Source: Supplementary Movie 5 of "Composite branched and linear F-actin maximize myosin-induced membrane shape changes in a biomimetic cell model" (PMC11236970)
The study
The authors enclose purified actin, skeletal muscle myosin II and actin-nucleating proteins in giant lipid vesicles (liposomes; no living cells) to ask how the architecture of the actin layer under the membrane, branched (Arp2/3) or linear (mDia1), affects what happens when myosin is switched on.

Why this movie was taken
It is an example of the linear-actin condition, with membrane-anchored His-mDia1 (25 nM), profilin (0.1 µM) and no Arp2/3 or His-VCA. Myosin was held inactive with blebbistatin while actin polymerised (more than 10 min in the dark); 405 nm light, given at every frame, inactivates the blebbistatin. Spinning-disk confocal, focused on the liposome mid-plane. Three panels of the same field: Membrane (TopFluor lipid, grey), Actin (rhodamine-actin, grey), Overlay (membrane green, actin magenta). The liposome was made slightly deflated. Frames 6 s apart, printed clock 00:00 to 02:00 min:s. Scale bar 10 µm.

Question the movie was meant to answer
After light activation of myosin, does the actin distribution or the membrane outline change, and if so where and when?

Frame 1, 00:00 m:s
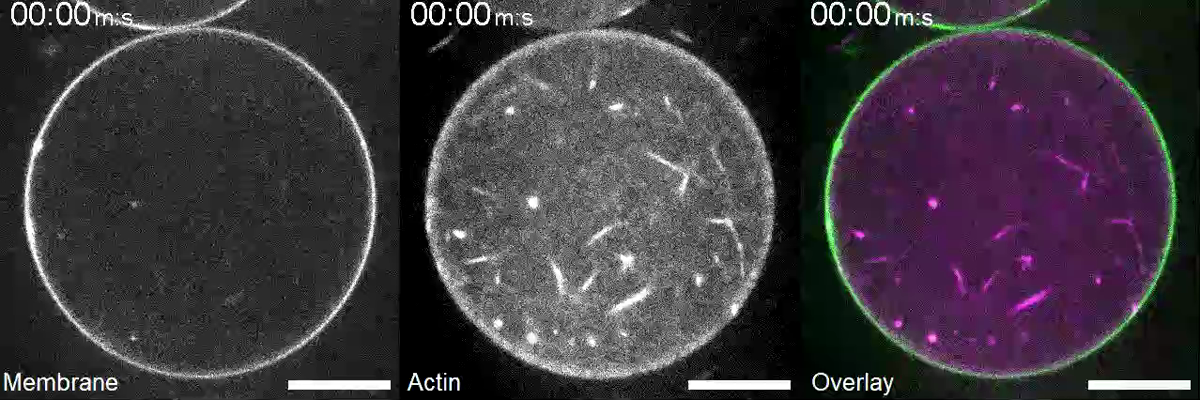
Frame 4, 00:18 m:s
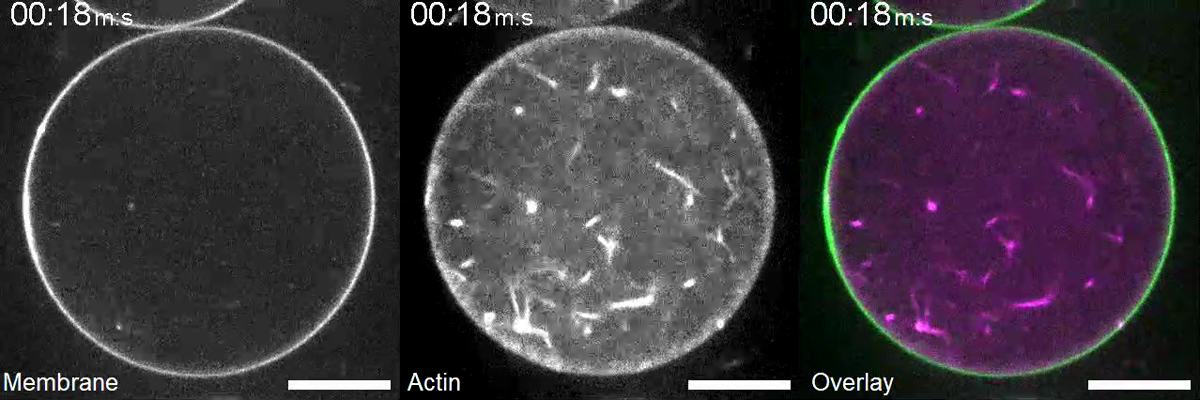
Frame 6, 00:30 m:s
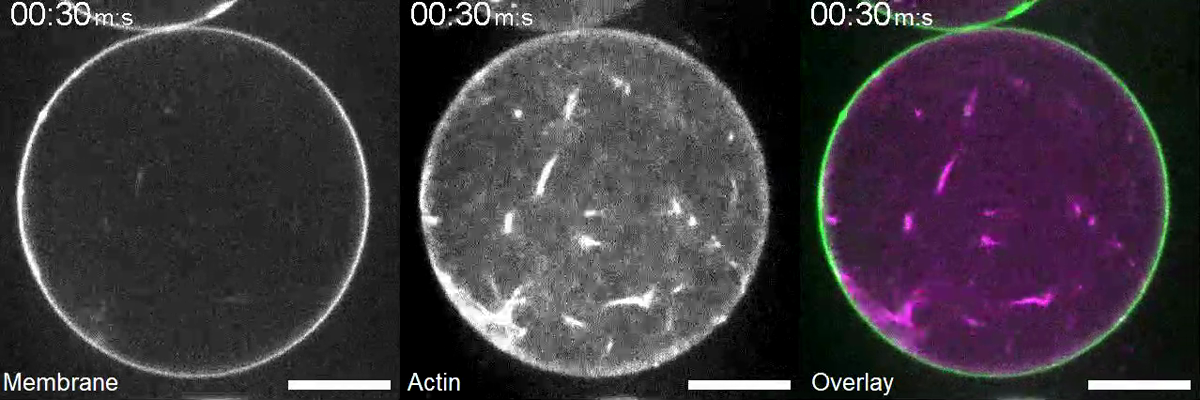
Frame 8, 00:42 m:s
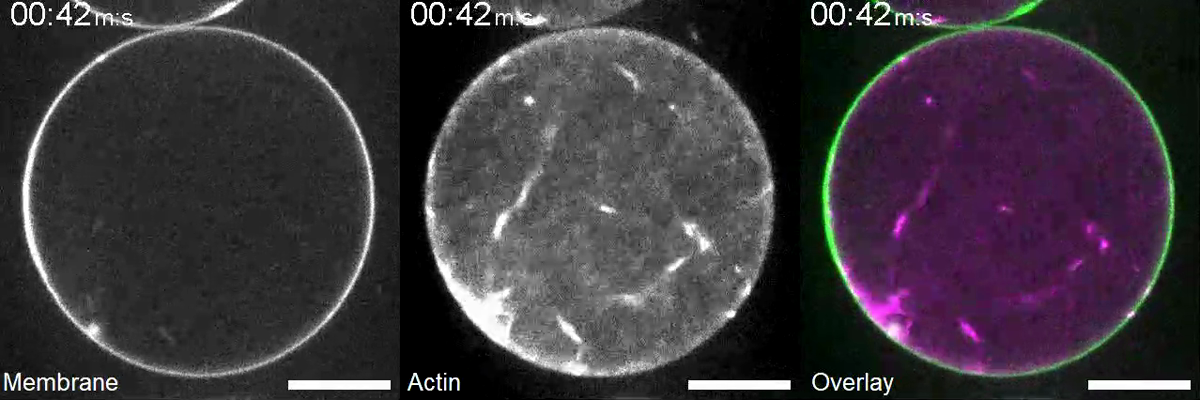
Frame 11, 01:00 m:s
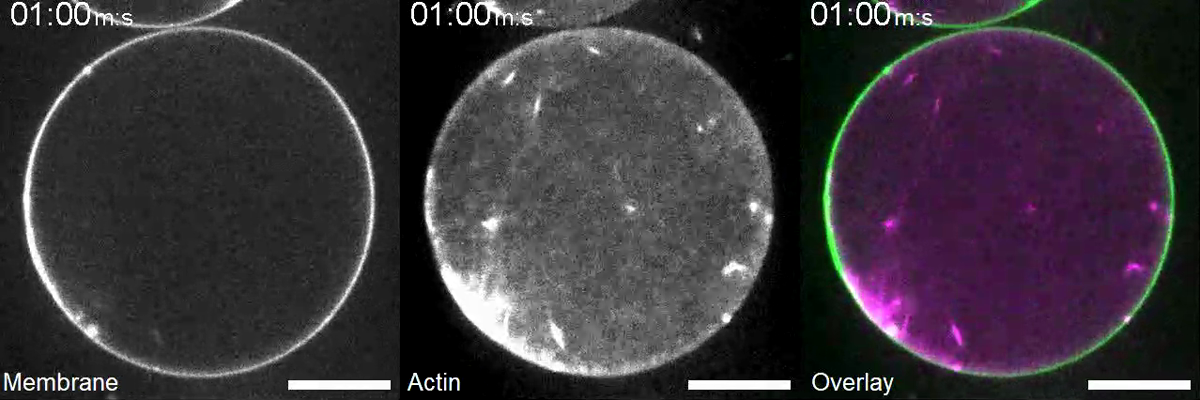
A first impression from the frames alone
The cap appears to start as two separate contractions, a cortical one and a lumen aster, joined by a sheet. At 00:18 the aster stands just inside the membrane. Further up the left membrane, a small fan or loop of actin already lifts off the cortex. At 00:24 this second site is a thickened cortical wedge, distinct from the aster and linked to it by haze, and by 00:30 they are one patch. The notes treat the aster as the first event, but the cortex may have begun to contract or buckle just as early. Polarity could then be set by the capture of one focus by another rather than by a single seed. That myosin drives the merger is inference.

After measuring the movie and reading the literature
Actin cap starts as several spots that join
In one artificial cell, after myosin is switched on, the bright actin cap at the lower left starts as at least three separate clumps, one of them on the membrane, that become one patch in the imaged slice within 12 to 30 seconds; whether one clump captures another was not tested.

What cannot be tested comes first. The movie is one optical plane every 6 s without labelled myosin, and I found no myosin-free linear-actin movie in the set. So the cause of the joining, and the idea that capture sets polarity, stay untested.

What is seen, in one vesicle, is this. The lower-left cap does not begin as one spot. I fitted the vesicle edge in each frame and measured actin along the cortical shell. At 00:18 a patch near 152 degrees rises 42 grey levels above its start, against noise of 5.6 and at most 22 outside this quadrant. The aster core is about 8 um away, 3 um inside the edge. At 00:24 the patch is at 80, with a dip of 41 on its aster side; at 00:30 that dip is gone.

The reader's account needs three changes. There are at least three sites, because a second lumen punctum at 131 degrees spreads into the haze that looked like a sheet. The aster punctum is already growing at 00:12, one frame before the cortex. And the merger is staged: the wedge joins the middle site by 00:30, but a dip toward the aster lasts until about 00:42. The final maximum lies between the starting sites, though on clipped pixels. Much of the aster's approach is shared by an uninvolved bundle, and a right-hand patch never joins.

The one other linear-actin movie also has several cortical foci, five or six segments at 00:18-00:24. Joining is less tidy: of five neighbouring pairs, two closed and stayed closed, one closed and reopened, two kept a dip. Joins outnumber splits in both vesicles (6 to 2 and 6 to 3), so some coarsening is likely, but some foci simply vanish, perhaps out of plane. The Arp2/3 vesicle has no joins; as its cortex hardly contracts, this is a weak control. A mixed vesicle has none at higher thresholds and two at lower ones.

The main rival is one three-dimensional aster cut several times by the plane, about one in four.

The paper reports asters for this condition and plots their net offset, but in the passages and figures opened not their order or joining. The nearest known result, from flat mDia1 networks, already says connected asters slowly merge. What remains new is a closed-vesicle example with a lumen and a cortical start, n = 1. The observation is real and its interest modest.

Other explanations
1. One 3D aster or sheet cut at two or three places by the plane. For: single plane, thin loop at 152 deg in frame 4, late reopening of gaps in Movie 4. Against: the wedge broadens on the cortex with a clear dip on its aster side, and Movie 4 has 5-6 segments spread around the contour at frames 4-5. Not excluded; about 0.25.
2. Rotation or drift brings material into the plane. For: a membrane nodule moves 200 to 237 deg by frame 9, lumen bundles about 1 deg per frame. Against: does not readily explain growth at a fixed angle with the gap filling. About 0.08 as main cause; contributes to apparent approach.
3. Codec, contrast or saturation. Against: 42 against noise sd 5.6, rising over frames, unsaturated at frame 4. Under 0.02. Clipping does limit all statements after frame 6.
4. Cortex thickens only after aster contact. Against in plane: at frame 4 the aster core (121 deg, r = 143 px) is about 8 um from the wedge (152 deg, r about 165 px; computed). Out-of-plane contact belongs to rival 1.

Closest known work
NEAREST: PMC9669029 (opened at passages). Flat mDia1 networks with skeletal myosin contract into asters joined by bundles, which retract when cut and 'slowly merge in time' (it cites Soares e Silva 2011, not opened). Same: mDia1, skeletal myosin, joining asters. Differs: open and flat, no lumen and cortex. What is left as new: only the closed-vesicle setting and the near-simultaneous start of a lumen and a cortical focus, in one vesicle.
PMC7295813 (opened at passages): actomyosin bridges pull a cluster to the boundary in extract droplets. Same: bulk body linked to the edge. Differs: extract, droplet, large pre-formed cluster.
PMC3996625 (opened at passages): cortical flow makes one cap, more caps with more myosin; no lumen aster in the passages.
PMC7349012 (opened at passages): local contractions make moving clusters in droplet cortices; no lumen aster in the passages.
PMC5007339 (opened at passages): light-activated contraction distinguished from coalescence of aggregates; flat.
PMC12139798 (opened at passages): liposome actomyosin and blebs; no joining foci in the hits.
PMC3545444 and PMC8050101: search listing only.

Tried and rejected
Membrane-panel circle fit (residual about 4-6 px) replaced by the actin-edge fit. Late fusion in Movie 4 rejected: smaller focus moves 166 to 192 deg, then vanishes; cap signal 5822 at frame 13, 5986 at frame 16, and the 190-237 dip never closes. Cap integrals rejected as mass measure (clipping). 'Haze as a sheet' narrowed: partly a third punctum. 'One patch by 00:30' narrowed: the 121-135 dip lasts to frame 8. Earlier distance of 10 um corrected to about 8 um. Membrane buckling: outline looks smooth in checks, no separate bulge analysis. A lumen aster joining cortex in Movie 4 is by eye only and not counted.

